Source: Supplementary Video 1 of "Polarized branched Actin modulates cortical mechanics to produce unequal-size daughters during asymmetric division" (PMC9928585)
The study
The authors image sensory organ precursor (SOP) cells in the dissected notum of Drosophila pupae. Each SOP divides along the anterior-posterior axis into an anterior daughter (PIIB) and a posterior daughter (PIIA). They ask how Actin at the cell cortex relates to cell shape and to the sizes of the two daughters.

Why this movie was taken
It is part of the basic description of a normal SOP division, without targeting of Actin regulators. One SOP expresses Lifeact-mCherry, which reports Actin, under the Neuralized promoter. Left: the Lifeact signal; the caption calls it red, but it is green in this file. Right: the same cell in a colour look-up table, running from blue (low signal) through green to red (high signal). Imaging is by spinning disk confocal, probably shown as maximum projections. The clock runs from 00:00 to 11:34, apparently min:s. Scale bar 5 µm. Anterior and posterior are not labelled in the frames.

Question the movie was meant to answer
How is Actin distributed around the cell cortex during SOP division, and does this distribution change over time?

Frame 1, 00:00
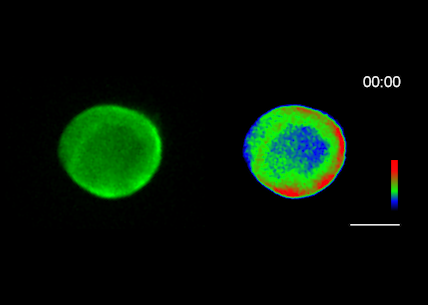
The sensory organ precursor (SOP) appears to be rounded up for mitosis and has not begun to cleave: it is nearly circular, about 10 µm across, with no furrow. Beneath its membrane lies the cortex, a thin Actin network that myosin II pulls on. In dividing cells generally, this network stiffens to round the cell, then a contractile ring pinches it at anaphase while the poles relax or extend. In SOPs, polarity proteins also mark the anterior and posterior sides, so that fate determinants such as Numb pass to the anterior PIIB. The movie asks whether cortical Actin is polarised too, and whether its distribution shifts as the two daughters are shaped and sized.

Cortical Actin is already uneven. Lifeact is strongest in an arc over one end and along one adjoining flank, and weakest at the opposite end. If these ends lie on the division axis, the cortex is polarised before cleavage, but their anterior-posterior identity cannot be read here. Cell tilt or uneven projection could contribute to the difference. The dim interior, displaced toward the Actin-rich end, is probably the spindle and chromosome region, which is poor in Actin, though no marker confirms this or the exact mitotic stage.

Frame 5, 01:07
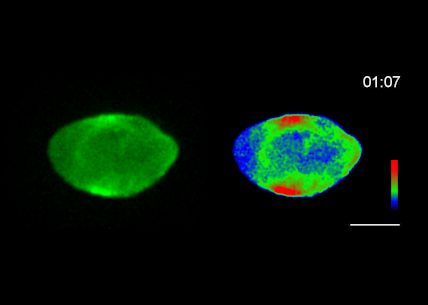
The SOP appears to have entered anaphase: its cortex relaxes at the poles while Actin gathers at the future cleavage site. Lifeact fades first from the Actin-rich end while the cell is still round. The cell then elongates from about 10 to 13 µm and narrows, with Lifeact concentrated in two opposing patches on its flanks, probably the contractile ring seen edge-on. Cortical flow toward the equator, polar disassembly and local assembly could each contribute.

The end that lost Actin briefly bulges outward at 00:44 with little Lifeact, while the Actin rim remains beneath. This looks like a bleb, where pressure pushes membrane off a weakened cortex. By 01:07 Lifeact lines the extended tip, suggesting cortex has re-formed there. The opposite pole expands smoothly and stays Actin-poor, so polarity is reduced but not lost. The initial asymmetry therefore did lie along the division axis. The patches sit slightly nearer the Actin-poor pole, but no clear furrow has formed.

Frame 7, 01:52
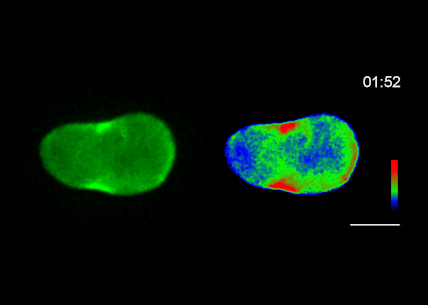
The SOP has begun cytokinesis, its contractile ring now narrowing the cell about 44% of the way from the Actin-poor pole. The Lifeact-rich flank patches draw closer together: the cell is roughly 7 µm wide there, down from about 8.3 µm at 01:07. One flank visibly folds inward while the other is only slightly indented. The cell lengthens by only about 0.5 µm, so most polar extension so far came before this reshaping.

The Actin-rich pole rebuilds its cortex as furrowing starts. Lifeact brightens at its tip by 01:29, then spreads into a broader arc by 01:52 as the pointed end rounds into a wide cap. The opposite pole stays Actin-poor and narrower, so cortical polarity has strengthened again.

The forming daughters already look unequal, with the larger lobe on the Actin-rich side, though outlines do not measure volume. Higher tension alone would tend to squeeze that lobe smaller. Its Actin may instead resist bending and hold the pole broad, but this movie cannot test that.

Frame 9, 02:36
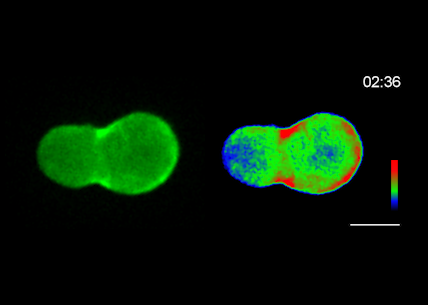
The SOP's contractile ring keeps closing, pinching the neck from about 7 to 5.6 µm, with both flanks now folding inward, while the whole cell lengthens by another 0.7 µm or so. Lifeact forms a faint band between the two flank patches, as expected for the ring's upper and lower faces in projection. The neck lies nearer the Actin-poor pole, about 42% along the cell, so the ring is cutting off a smaller lobe on that side.

The Actin-rich pole reinforces its cortex meanwhile: its Lifeact arc brightens and spreads along one flank of the larger lobe. Local assembly is a likely cause, though cortical flow could contribute. The opposite pole stays dim, so polarity is strengthening.

Both lobes round up, yet the larger stays about 8.3 µm wide and the smaller about 6.3 µm. With the neck still wide, pressure probably equalises between them, and tension alone would make unequal lobes prone to squeeze cytoplasm across. No such shift is visible, which fits a stabilising role for polar Actin but does not prove it.

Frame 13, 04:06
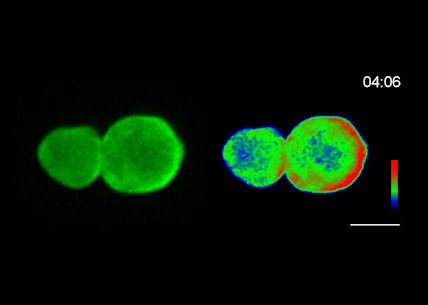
The SOP's contractile ring is closing, leaving two daughter-shaped lobes joined by a neck about 3.7 µm wide, down from 5.6 µm. The flank patches of Lifeact shrink and dim as the neck narrows, so ring Actin is probably being disassembled during constriction, although less overlap in projection could contribute.

Meanwhile, the Actin-rich pole thickens its cortex into a broad crescent over the far side of the larger lobe. Actin is now mainly polar rather than equatorial, while the smaller lobe remains comparatively poor.

By 03:44 that pole pushes out a small, pointed, Lifeact-poor bulge with the Actin rim beneath, resembling the earlier bleb. By 04:06 the bulge is blunter and Lifeact reaches closer to its tip, as if cortex is re-forming there. Pressure can therefore probably still detach membrane locally from this reinforced cortex, so dense Actin alone may not ensure firm attachment. The lobes nevertheless remain unequal, about 7.9 and 6.1 µm wide, with no visible collapse of either.

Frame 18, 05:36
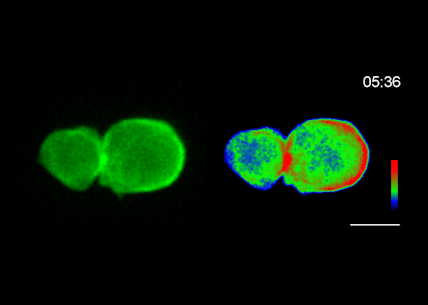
The SOP now builds Actin between its two daughters as the outline of the neck stops narrowing. The neck reaches about 3.4 µm by 04:28, holds there until 05:13, then widens slightly to about 4.0 µm at 05:36. Lifeact is weak there until 04:51, lines the whole contact by 05:13, then forms an intense focus about 2 µm long at 05:36. It splits toward one notch into two layers, probably the apposed daughter cortices. The focus could be the last of the contractile ring closing off-centre, or new Actin assembling at the daughter interface. Without a membrane or ring marker, I cannot tell whether the cytoplasm is separated, since touching daughters overlap in projection.

The larger daughter keeps its polar crescent almost unchanged, about 1 µm thick, and its pole has rounded again where the bulge was. From 04:51 a small, Lifeact-poor protrusion grows on its flank beside the neck, away from the crescent, probably a bleb. The smaller daughter also begins to bleb beside the neck: a Lifeact-poor shoulder lies outside an Actin arc on one flank by 04:51, and the opposite flank bulges dimly by 05:13. The lobes stay unequal, near 7.6 and 6.4 µm wide.

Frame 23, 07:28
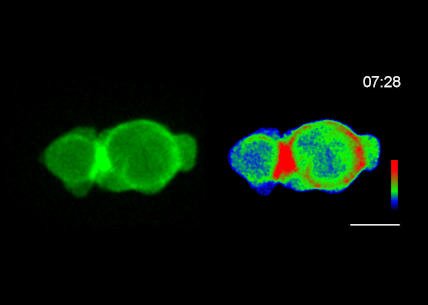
The two daughters now assemble Actin heavily at their shared interface while both push membrane outward in blebs. Between them, the Lifeact focus grows into a wedge about 3.5 µm long and up to 2 µm thick, as the outline at the neck widens from about 4.0 to 4.6 µm. Continued growth after the neck stopped narrowing favours new assembly over a closing ring remnant, though ring compaction could contribute. In other SOP studies, Arp2/3 and WASp are needed for an Actin-rich structure at the daughter interface (PMC11240559); the same machinery may act here.

The larger daughter's polar crescent fades from 05:58 and is weakest at 06:21, then partly recovers in patches and concentrates at the pole by 07:05, just as a Lifeact-poor bleb emerges there. By 07:28 the bleb is about 3.5 µm wide, contains moderate signal and leaves the Actin rim beneath. Near the neck, a curved Lifeact arc brightens by 06:21, then weakens; it is probably old cortex left behind a flank bleb, or cortex at another depth. The smaller daughter's blebs enlarge on both flanks, so blebbing is not confined to one daughter. Their Actin-rimmed bodies remain clearly unequal.

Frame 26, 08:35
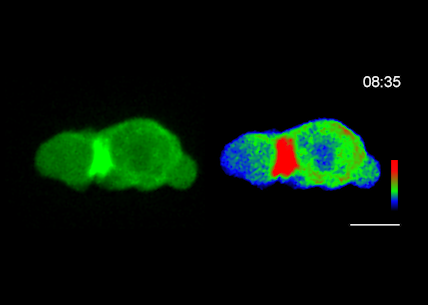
The larger daughter completes a bleb cycle at its Actin-rich pole, then starts another nearby. Lifeact fills the bleb by 07:50 as the rim beneath loses definition, and by 08:13 the bulge has largely been drawn back into a broad, rounded pole. This order fits old cortex disassembling while new Actin, probably with myosin II, retracts the bleb. By 08:35 a new Lifeact-poor bulge, about 3 µm wide, emerges toward one flank, so pressure is probably being released at successive weak sites. The polar crescent is now fainter and more diffuse, having spread or disassembled as its bleb was resorbed.

The smaller daughter swells at its far pole: a Lifeact-poor cap lies outside its old rim at 07:50 and is larger by 08:13, then that rim blurs as the end broadens. Its Actin-poor pole therefore also blebs, beyond the earlier flank sites.

Between them, the interface grows to about 3.9 µm long and 2.5 µm thick at its widest, strengthening the case for new Actin assembly over ring compaction. For the moment the contact holds much more Actin than the pole.

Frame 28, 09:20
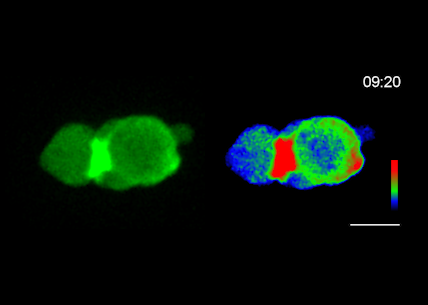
The larger daughter retracts its polar bleb by re-covering it with cortex, then blebs again beside it. Lifeact enters the bleb and lines its tip by 08:57, while the bleb has barely shortened. By 09:20 the tip has drawn back about 1.5 µm into a small, Actin-dense knob. Actin arriving before retraction fits a contractile cortex, probably pulled by myosin II and compacted as the membrane area shrinks. A new, very dim bleb about 2 µm across then emerges on the other side of the pole, suggesting that pressure again found a weak membrane-cortex attachment.

The polar crescent is strong again, densest at the knob. Polar Actin therefore fluctuates with blebbing while interface Actin persists. The interface is about 4 µm long and hardly expands after 08:57, although display saturation hides changes in its density.

The smaller, Actin-poor daughter briefly bulges near the neck, then becomes shorter and broader. The daughters remain unequal through these shape changes.

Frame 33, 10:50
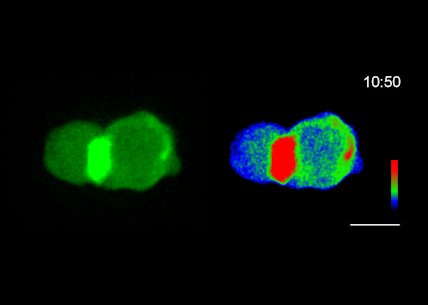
The two daughters broaden their shared Actin-rich contact while the larger one keeps cycling blebs at its pole. The interface holds its size until 09:42, then grows to about 4.7 µm long by 10:27 and becomes a more even block, and the outline at the neck widens with it. New Actin assembly remains the likely driver, perhaps helping the daughters spread against each other, although rotation could alter the projected length.

In the larger daughter, the dim polar bleb is lined with Lifeact by 09:42 and gone by 10:05, when a broad Lifeact-poor bulge appears beside it. Actin lines that bulge by 10:27 without drawing it in completely. By 10:50 a small new bleb emerges next to the brightest part of the crescent, so Actin density again does not seem to prevent local membrane detachment.

The smaller daughter's pointed far end rounds up between 10:05 and 10:27 and shortens by about 0.6 µm, perhaps as its cortex tightens. The daughters remain about 7.9 and 6.4 µm wide.

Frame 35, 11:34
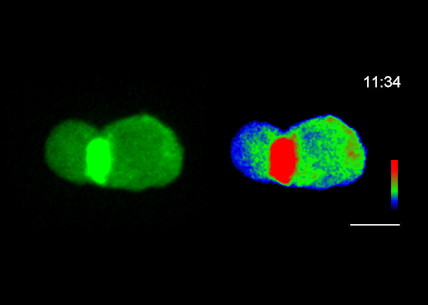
The larger daughter's polar bleb becomes a swelling of almost the whole pole, and the dense cortex beneath it comes apart. By 11:12 the small bleb has merged into a broad Lifeact-poor cap, with the bright part of the old crescent reduced to a weak patch well inside the new edge. By 11:34 moderate Lifeact reaches almost to that edge, and the pole is smoothly rounded about 1 µm farther out than the previous rim. Membrane probably detached over a wide area, then a thin new cortex formed while the old one disassembled; nothing has yet been pulled back. Part of the weakening could be cortex moving out of the projected depth.

The daughter interface holds at about 4.8 µm, so its growth has at least paused, though saturation hides changes in density. The smaller daughter rounds up, its far pole still Actin-poor.

The daughters end unequal, about 7.8 and 6.3 µm wide, so their difference outlasts a fluctuating polar crescent. The main Actin enrichment has passed from pole to equator, back to the pole, and finally to the contact, while the larger daughter's pole stays richer than the opposite one.

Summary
An SOP divides by relaxing its polar cortex, pinching with an Actin-rich ring and rebuilding cortex around two unequal daughters. At 00:00 the rounded cell already carries more cortical Actin toward one end and along a flank. By 01:07 it elongates, loses some polar Actin and gathers Actin at the equator. Furrowing is clear by 01:52, slightly nearer the Actin-poor pole, as the Actin-rich pole rebuilds its crescent. By 02:36 the larger lobe is plainly on the Actin-rich side. The neck narrows to about 3.4 µm by 04:28, while ring Actin declines and the polar crescent thickens.

From 05:13 Actin builds up between the daughters, forming a contact block about 4.8 µm long by 10:27, with a pause in its growth around 09:00-09:42. Both daughters bleb; the blebs are often re-covered by Actin, most conspicuously at the larger daughter's pole. By 11:34 the crescent is patchy, yet the daughters remain unequal, about 7.8 and 6.3 µm wide.

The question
Cortical Actin is polarised along the division axis, and its distribution changes. One pole is enriched at 00:00; Actin then gathers at the equator (01:07-01:52), while the same pole is reinforced from 01:29 to 04:51 (compare 02:36). The opposite pole stays poorer throughout. Later the contact dominates (09:20, 11:34), and the crescent fluctuates. The Actin-rich pole belongs to the larger daughter.

The movie answers clearly for this one cell, but only partly for SOPs generally. Anterior and posterior are unlabelled. Other work describes a larger posterior cell (PIIA) and more branched Actin in the posterior cortex (PMC11240559), so the Actin-rich pole is probably posterior and the larger daughter probably PIIA. This movie alone shows correlation with size, not cause. In a companion movie of the study, targeting the Actin regulator WAVE to the anterior pole makes the anterior daughter Actin-rich and the larger one, which supports a causal role. Saturation and projection limit quantification.

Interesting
1. The daughters accumulate Actin after the neck outline stops narrowing (05:13-10:50). This is probably new assembly that builds their contact, perhaps by Arp2/3 and WASp, which other SOP work requires for an Actin-rich structure at this interface (PMC11240559). I am confident of the accumulation, less so of its source. Imaging ring myosin and membrane, inhibiting Arp2/3 after furrowing, and photoactivating Actin in one daughter would test this.

2. The Actin-rich pole blebs repeatedly (00:44, 03:44, 07:05-11:34), and the smaller daughter blebs too. Dense Actin may therefore not guarantee membrane attachment. Polar blebs are thought to release pressure during cytokinesis in other cells (PMC6933522). Blebbing is likely here, but two companion movies with altered Actin regulation show no comparable blebs, so it may not belong to every division; dissection or phototoxicity could promote it. Imaging membrane, Moesin and myosin II in intact pupae, then altering Moesin activity, would test this.

3. Actin enrichment weakens at one pole by 00:44, then returns there from 01:29. A cue other than dense Actin may remember the pole; Lgl-dependent posterior enrichment of Rac and Cdc42, reported in SOPs (PMC11240559), is a candidate. I am moderately sure of the recovery and unsure of the cue. Briefly depolymerising Actin while imaging polarity proteins and Arp2/3 regulators would test whether enrichment returns to the same pole.

